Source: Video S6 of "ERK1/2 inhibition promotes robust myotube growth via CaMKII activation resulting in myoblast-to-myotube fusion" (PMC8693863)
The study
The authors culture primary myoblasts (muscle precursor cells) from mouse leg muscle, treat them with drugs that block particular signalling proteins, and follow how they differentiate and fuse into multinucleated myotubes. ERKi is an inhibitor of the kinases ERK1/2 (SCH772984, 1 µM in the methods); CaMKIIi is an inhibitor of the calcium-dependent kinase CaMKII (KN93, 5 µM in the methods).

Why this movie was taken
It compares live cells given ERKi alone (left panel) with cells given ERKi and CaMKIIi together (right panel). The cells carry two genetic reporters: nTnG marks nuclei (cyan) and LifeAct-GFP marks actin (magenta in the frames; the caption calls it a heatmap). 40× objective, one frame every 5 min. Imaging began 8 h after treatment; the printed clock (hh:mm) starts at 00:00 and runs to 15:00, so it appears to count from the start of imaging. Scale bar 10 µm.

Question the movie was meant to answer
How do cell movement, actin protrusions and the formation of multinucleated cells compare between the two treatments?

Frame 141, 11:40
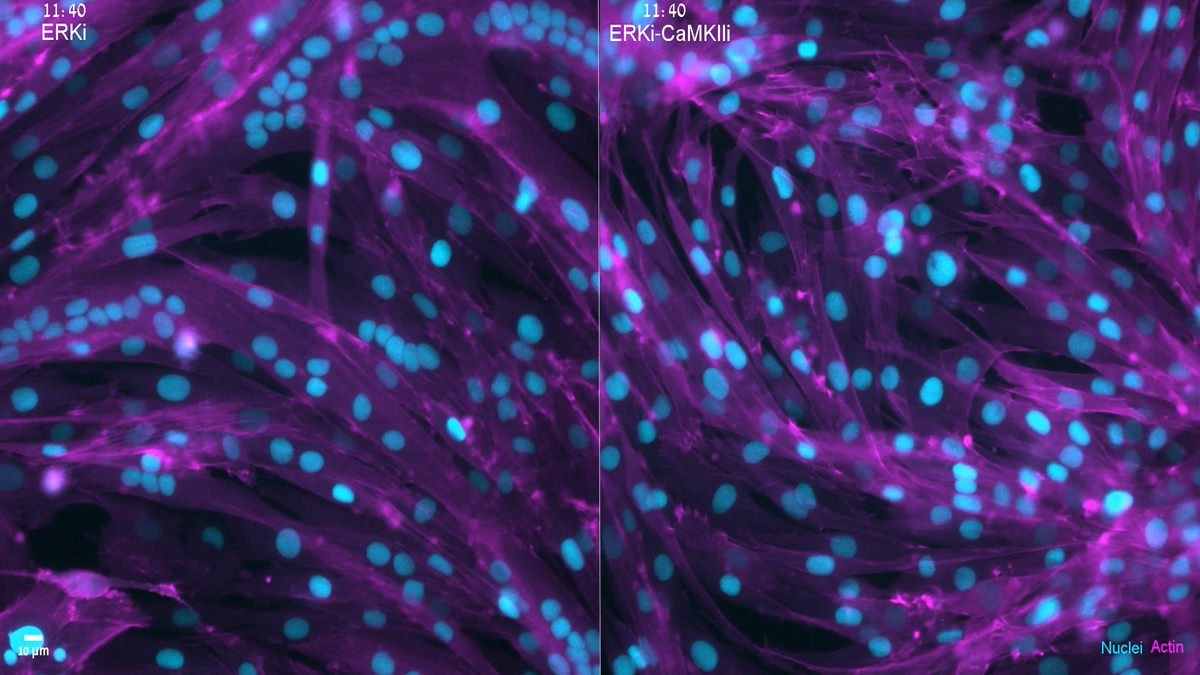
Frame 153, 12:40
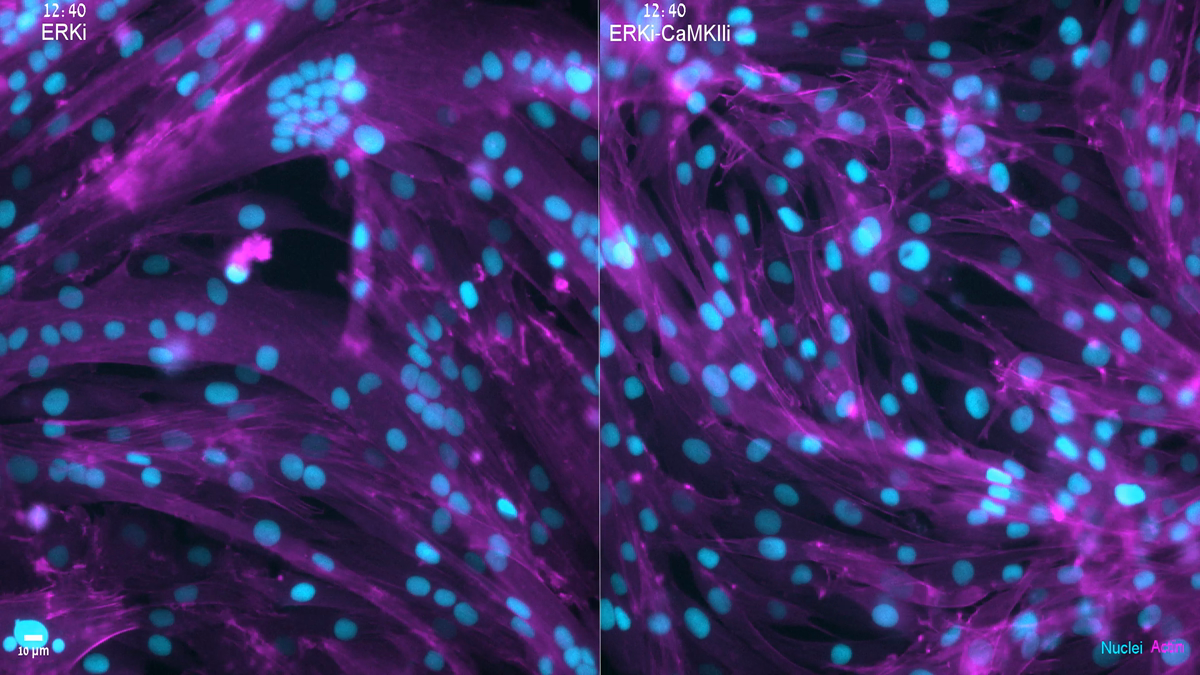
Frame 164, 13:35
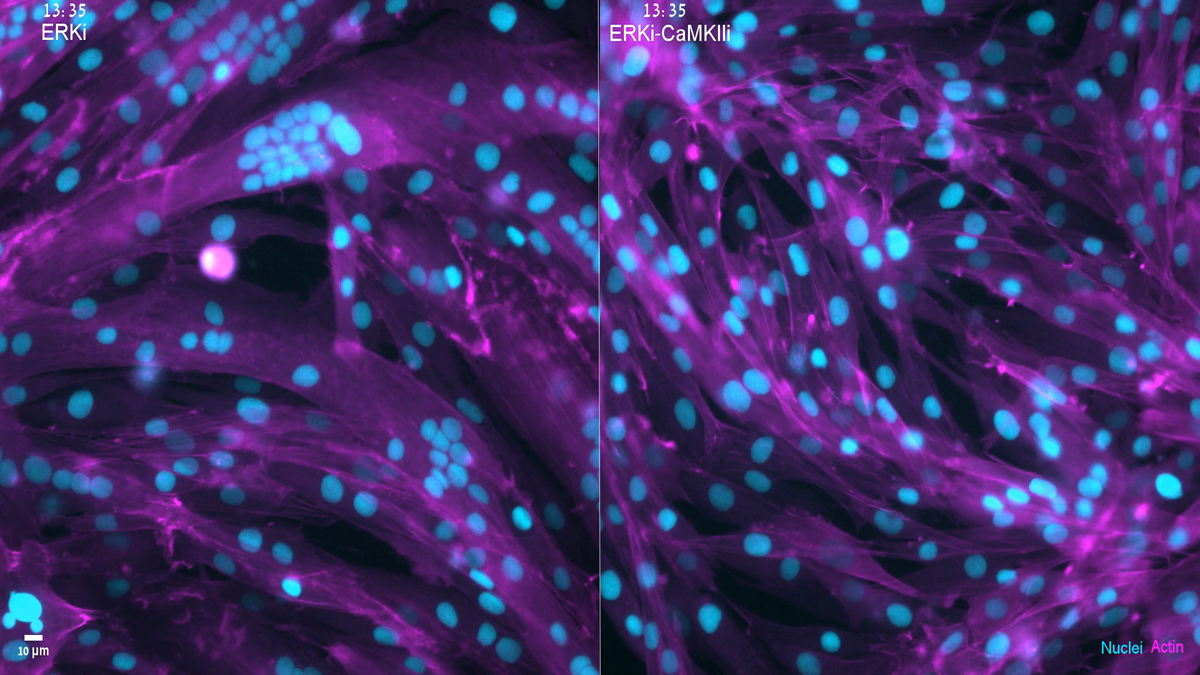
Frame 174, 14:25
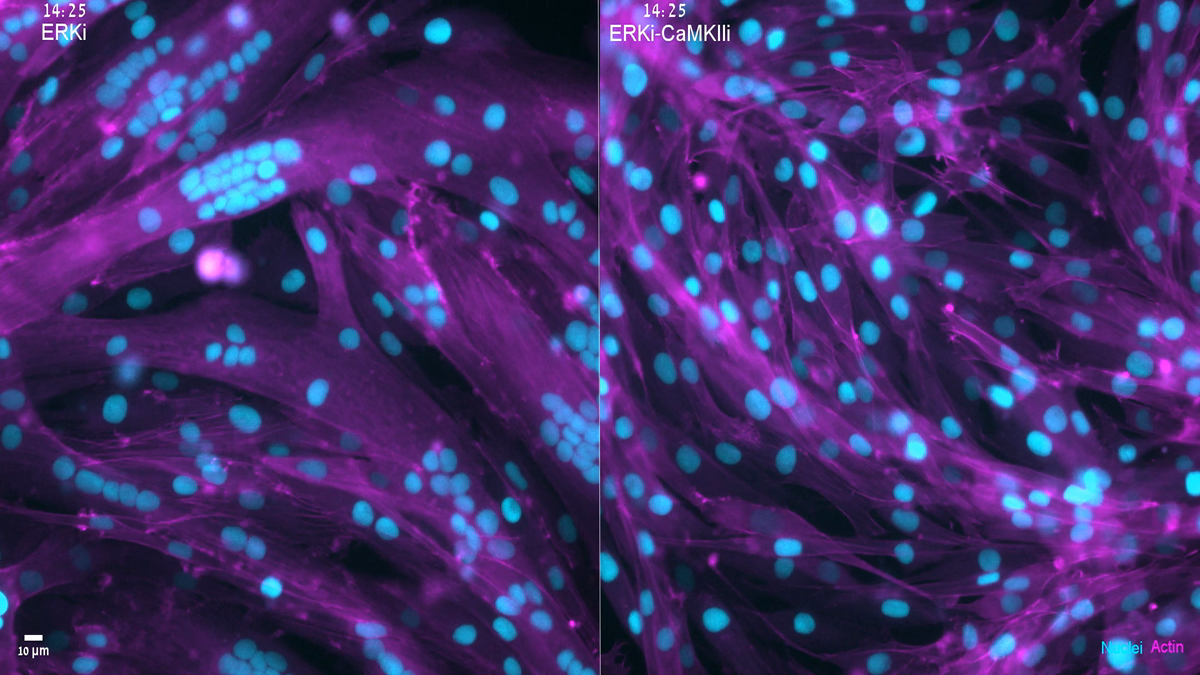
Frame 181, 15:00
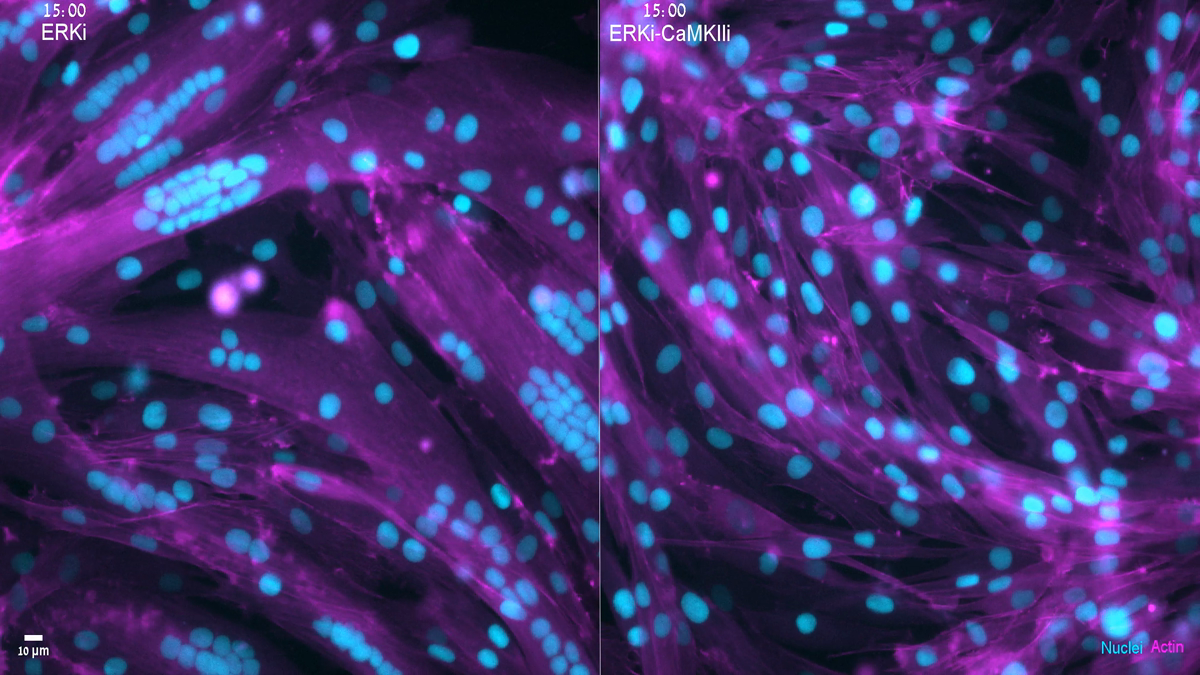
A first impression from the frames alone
Myotube nuclei collapse from a curving file into a dense block within about half an hour, then reorder into parallel rows and glide as a raft. Frames: a curving file (11:30-12:00) becomes a compact, irregular block by about 12:25. By 14:25 the block is a tidy array of rows parallel to the fibre and has shifted along it. Other blocks show similar packing by 15:00. Knowledge: new nuclei in myotubes are moved by microtubule motors and later spread out. Inference: a collapse-then-align sequence suggests a collective state, such as nuclei coupled by shared microtubules or squeezed by a narrowing fibre, rather than nuclei centring one by one. The raft could also be carried by movement of the whole myotube.

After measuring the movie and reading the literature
Muscle nuclei pack, line up, and slide together
In one fast-growing mouse muscle cell, two groups of nuclei run together into a block of about twenty that stretches into rows and slides about 80 µm, but most nuclei in a neighbouring muscle cell slide the same way, so the cause is unknown.

The tests that would settle the cause could not be run: there is no membrane, microtubule or mitochondrial marker, and actin texture ahead of the nuclei was too noisy. What follows rests on one block of nuclei in one field.

When myoblasts fuse, nuclei usually gather centrally and later spread. The first reader saw a file collapse into a block, reorder into rows and glide. The block is real, but its origin differs. Between 11:20 and 12:25, about eight nuclei on the left and five or six on the right, plus others from the top edge, run together into a pack of about twenty. This looks like gathering after two myotube portions have joined. Over about two hours the pack narrows from about 48 to 34 µm, lengthens and shows three to four rows. It travels about 80 µm in 130 minutes as one body. Camera drift is too small to explain this.

The glide is less special than it looks. Of 20 tracks in the upper myotube region, 17 moved the same way over the same 50 minutes (11 of 14 after removing doubtful links), with a median displacement of 62 px against 70 px for 8 of 8 block nuclei. A nucleus apparently in a separate cell beneath also moved along. The speed, 0.75 µm/min, is close to the paper's own average for nuclei under this drug, about 0.67. Shared motion of adjacent cells is therefore my favoured reading, but tension itself was not measured. An earlier point, that far-left nuclei stay still, is withdrawn: those tracks were printed label text, and the three real left-side tracks disagree in direction.

Evidence the other way: a dim nucleus ahead stays put until the pack arrives, and texture behind is slow, as transport inside the cell would predict. That nucleus may lie below the fibre. Coupling by microtubules is neither shown nor excluded.

Repeats are few. Rows form in the upper myotube, and a dense block enters at the side already made; a third group spread without packing. The single comparable movie shows no such raft. The panel with both inhibitors never reached this density, but it makes few large myotubes, so no CaMKII effect on nuclei follows.

The paper's fixed images already show crowded nuclei in ERKi myotubes (Figs 5F and S6A), without remark in the text read. Touching chains and width-dependent files are known. Left as new is only the live order of events, once.

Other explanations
1) Motor-driven transport of microtubule-coupled nuclei (first reader's idea). For: moves as one raft, passes a still nucleus, texture behind is slow. Against: adjacent cells co-move; ordinary speed; no marker. About 30%.
2) Whole-myotube sliding alone. For: red texture in the block moves with it, but nuclear shadows dominate it there. Against: slow texture behind; texture ahead matches anything from about zero to block speed. About 15%.
3) Separate mononucleated cells stacked together. Against: no actin borders between nuclei at frames 164-181. No membrane marker; about 5%.
4) Drift or display artefact: excluded for the block's motion by the small whole-image shift. The far-left nuclei I cited before as still are label text and are no longer used.

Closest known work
Nearest: PMC6775114 (opened): linear chains of touching nuclei in cultured human myotubes, with nesprin-1 and kinesin at the junctions; nuclei go to the centre after fusion. Same: touching nuclei in files. Left as new: only the live order of events, in one block.
PMC6013246 (opened): Drosophila; nuclei cluster after fusion then spread; wide cells have double files, narrow cells single files; microtubule force-balance model. Same: clustering after fusion, row number follows width. Differs: spaced, repelling nuclei; no touching raft.
PMC4270490 (not opened, abstract only): kinesin and dynein position myonuclei.
Recalled, not checked: older live work on nuclear centration in myotubes.
Searches 33-35 and 37 found no report of the same sequence; this is a limited search.

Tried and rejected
Component counting of block members was unstable (1-17 per frame) and dropped. Tracks broke inside the block: 18 members found at frame 181, only 4 traced to before frame 151, and that set includes the still nucleus ahead, so no neighbour-retention figure is claimed. Some upper tracks have steps over 13 px and may be mislinks (e.g. -118, -107 px); counts are given with and without them. LifeAct texture ahead of the block is too scattered to use. The far-left 'still nuclei' were printed text and were withdrawn. The density test also fired in mmc4 (up to 2.9%) at frames 91-121, so it is not specific to one cytoplasm.

